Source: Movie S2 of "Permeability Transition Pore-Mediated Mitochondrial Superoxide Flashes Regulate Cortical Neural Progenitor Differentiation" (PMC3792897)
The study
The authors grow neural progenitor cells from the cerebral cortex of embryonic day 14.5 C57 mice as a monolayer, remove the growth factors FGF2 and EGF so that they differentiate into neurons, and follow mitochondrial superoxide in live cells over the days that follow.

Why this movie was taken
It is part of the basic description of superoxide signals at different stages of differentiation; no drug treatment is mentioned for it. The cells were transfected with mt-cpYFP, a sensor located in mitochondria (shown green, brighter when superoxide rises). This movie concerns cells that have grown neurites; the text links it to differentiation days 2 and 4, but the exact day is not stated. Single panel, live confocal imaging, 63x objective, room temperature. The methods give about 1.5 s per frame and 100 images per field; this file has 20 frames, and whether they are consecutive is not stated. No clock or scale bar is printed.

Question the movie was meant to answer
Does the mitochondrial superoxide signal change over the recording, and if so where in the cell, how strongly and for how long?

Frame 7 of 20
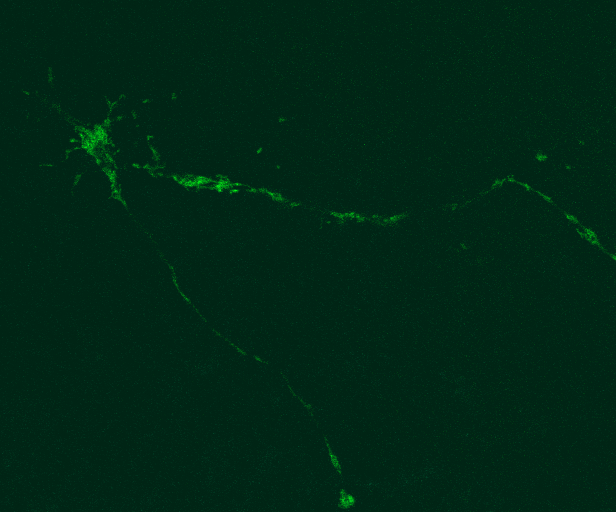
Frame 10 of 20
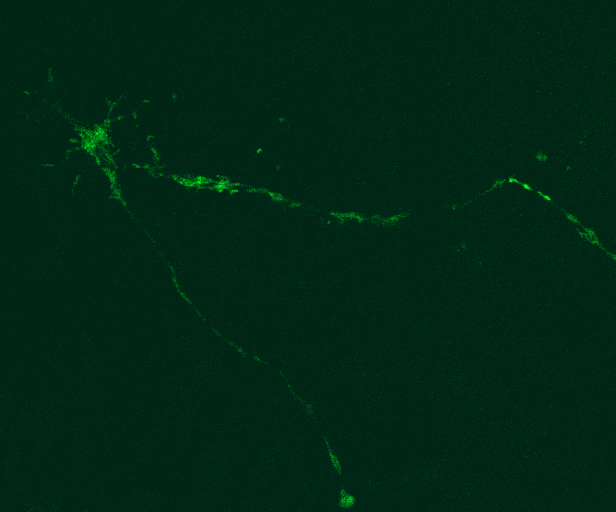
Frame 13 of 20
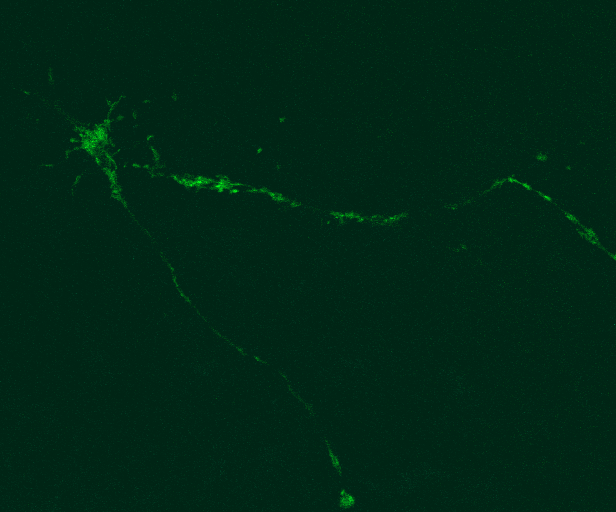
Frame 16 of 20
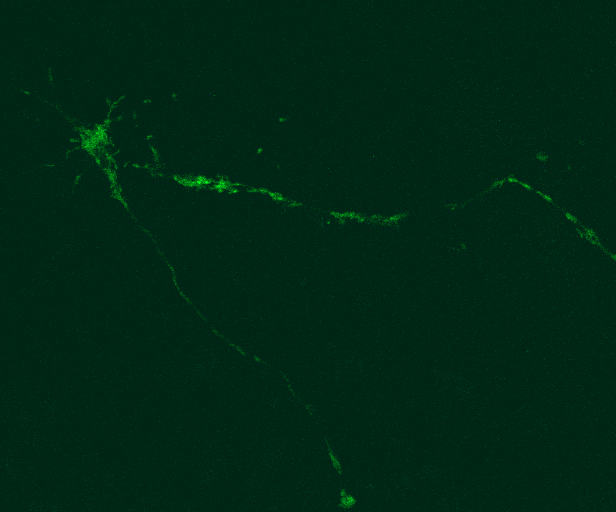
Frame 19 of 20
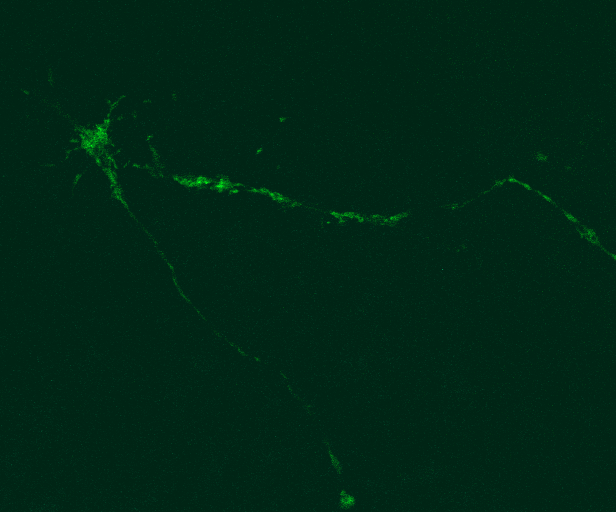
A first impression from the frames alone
One strong, local and largely reversible mt-cpYFP flash with no reported drug. Seen: the row is at rest through frame 8, about 1.3 times baseline in frame 9 and about 1.9 times in frame 10. It falls by more than half of that rise by frame 12 and reaches its earlier level by about frames 17 to 18. The bundles, the thin neurite and the cell body network show nothing comparable, so a whole-field laser or focus change does not explain it. Known: mt-cpYFP flashes occur in single mitochondria in other cells, and the probe also responds to pH. Inference: a transient superoxide burst, matrix alkalinisation, or both, perhaps with brief depolarisation. This is the clearest event in the movie and the likely answer to its question, although the class of event is already described.

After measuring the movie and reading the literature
A brief local mitochondrial flash in a neurite
In one neurite of one young mouse neuron, a short row of mitochondria nearly doubles its sensor brightness within two frames and fades over the next several, a real event that the paper itself circles in a figure as a typical flash.

What cannot be tested comes first. The movie has one channel, no pH probe, no potential dye, no second excitation trace and no z-stack. It can show that a flash happened, not what caused it.

The flash is real, and it is one event in one cell. Just past the bend of the second process, a row of three bead-like mitochondrial bodies is near baseline for eight frames (apart from a dip to 0.87 in frame 7), rises to 1.27 in frame 9 and 1.80 in frame 10, then falls with a half-decay of about 1.8 frames. All three beads peak together. The clusters on either side do not brighten, and none of 76 other bright tiles exceeds 1.36 in frame 10, against 1.69-2.34 in three of four row tiles. Drift is a fraction of a pixel and no frames repeat. The one other movie opened has the same kind of event across a whole cell, while a separate neurite there stays flat.

Two further readings are weaker. The raw trace returns to baseline, but other parts of the cell drift in different directions: the corrected level at frames 17-18 is anywhere from 0.93 to 1.59. Full recovery, or its absence, is undetermined. Second, the distal segment shortens by about 15% and re-extends, the largest change among 16 segmented bodies. The other flash body changes only 7% and does not clearly re-extend, and one non-flashing body changes 8%. End positions barely move, and light lost at the ends does not separate flashing from non-flashing bodies. Uneven brightening could contribute. Summed light rises by 50-80%, so shortening does not explain the flash.

The best explanation is an ordinary mitoflash, with rise and decay of the order the authors report if frames are 1.5 s apart. Superoxide alone is not established: a superoxide-insensitive pH probe reports the same class of event, and dendritic mt-cpYFP flashes come with alkalinisation.

It is not a new finding. Figure 2A shows this very cell as the day 4 example and outlines this very row, 'Flash at process', and the movie legend announces it. All five figures and Figure S1 were viewed; none plots this trace. The paper's mean amplitude of about 0.28 is lower than my 0.80, but I get 0.15-0.39 without background subtraction, so no conflict is shown. Shortening with redox and pH transients is already known in mouse axons. The observation is sound, expected and already reported, so interest is low.

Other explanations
1. Focus or z shift. For: the right-hand side and thin neurite dim while the first bundles brighten late, so slow focus tilt is likely, and no z-stack exists. Against: clusters within about 20 px on either side do not rise in frames 10-12 while all three beads nearly double. About 3%.
2. Contraction concentrating the probe. For: some axial shortening. Against: summed light over wide boxes rises to 1.81 and 1.50. About 3% as sole cause.
3. Gain, laser or splice. Against: median of other tiles 0.97 in frame 10, constant background, no repeats. Under 1%.
4. Apparent shortening from uneven brightening of the bead centres. For: end positions barely move and the end-light test does not discriminate. Not excluded, about 30%.
5. Pure superoxide burst against pH or both. Not separable here; pure superoxide about 10-20%.
6. Light-induced flash. Photoactivation can elicit mitoflashes (PMC5484698), though with deliberate laser pulses; not testable here.

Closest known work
Nearest: PMC3792897 (source, opened): the same event, circled and classed as a process flash. Left over: its individual trace and possible shortening.
PMC5484698 (opened at passages): spontaneous mt-cpYFP flashes in dendrites of cultured hippocampal neurons, with alkalinisation and reversible depolarisation. Same: probe, neuronal process, abrupt local rise. Differs: confined to single organelles, lasting tens of seconds, older neurons.
PMC4802380 (opened at passages): redox and pH transients in mouse axons with shortening and re-elongation, pearl-on-string shapes, local clusters. Differs: adult intercostal axons, other probes.
PMC3981180 (opened at passages): flashes as alkalinisation of about 0.4 pH units with depolarisation, spreading between contiguous mitochondria. Differs: pH probe SypHer; not these neurites.
PMC5331265, PMC2946926 (search openings only, not opened): flashes as pH transients; flashes in coherent muscle arrays argued from MitoSox.

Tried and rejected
Whole-field change, drift, duplicate frames and major saturation: rejected. Second flash elsewhere: none; largest one-frame rises are in the row (1.04, 0.85), largest elsewhere 0.42. Persistent elevation after the flash: dropped, as the correction gives 0.93-1.59 depending on reference. Light lost at the bead ends as proof of shortening: dropped after the halo test on all bodies did not separate flash from non-flash bodies. General shortening of all beads: narrowed to the distal segment. Exponential fit for the distal segment: tau 6.3, se 7.5 frames, not used. Wave along the row: not resolved, both segments peak in frame 10.

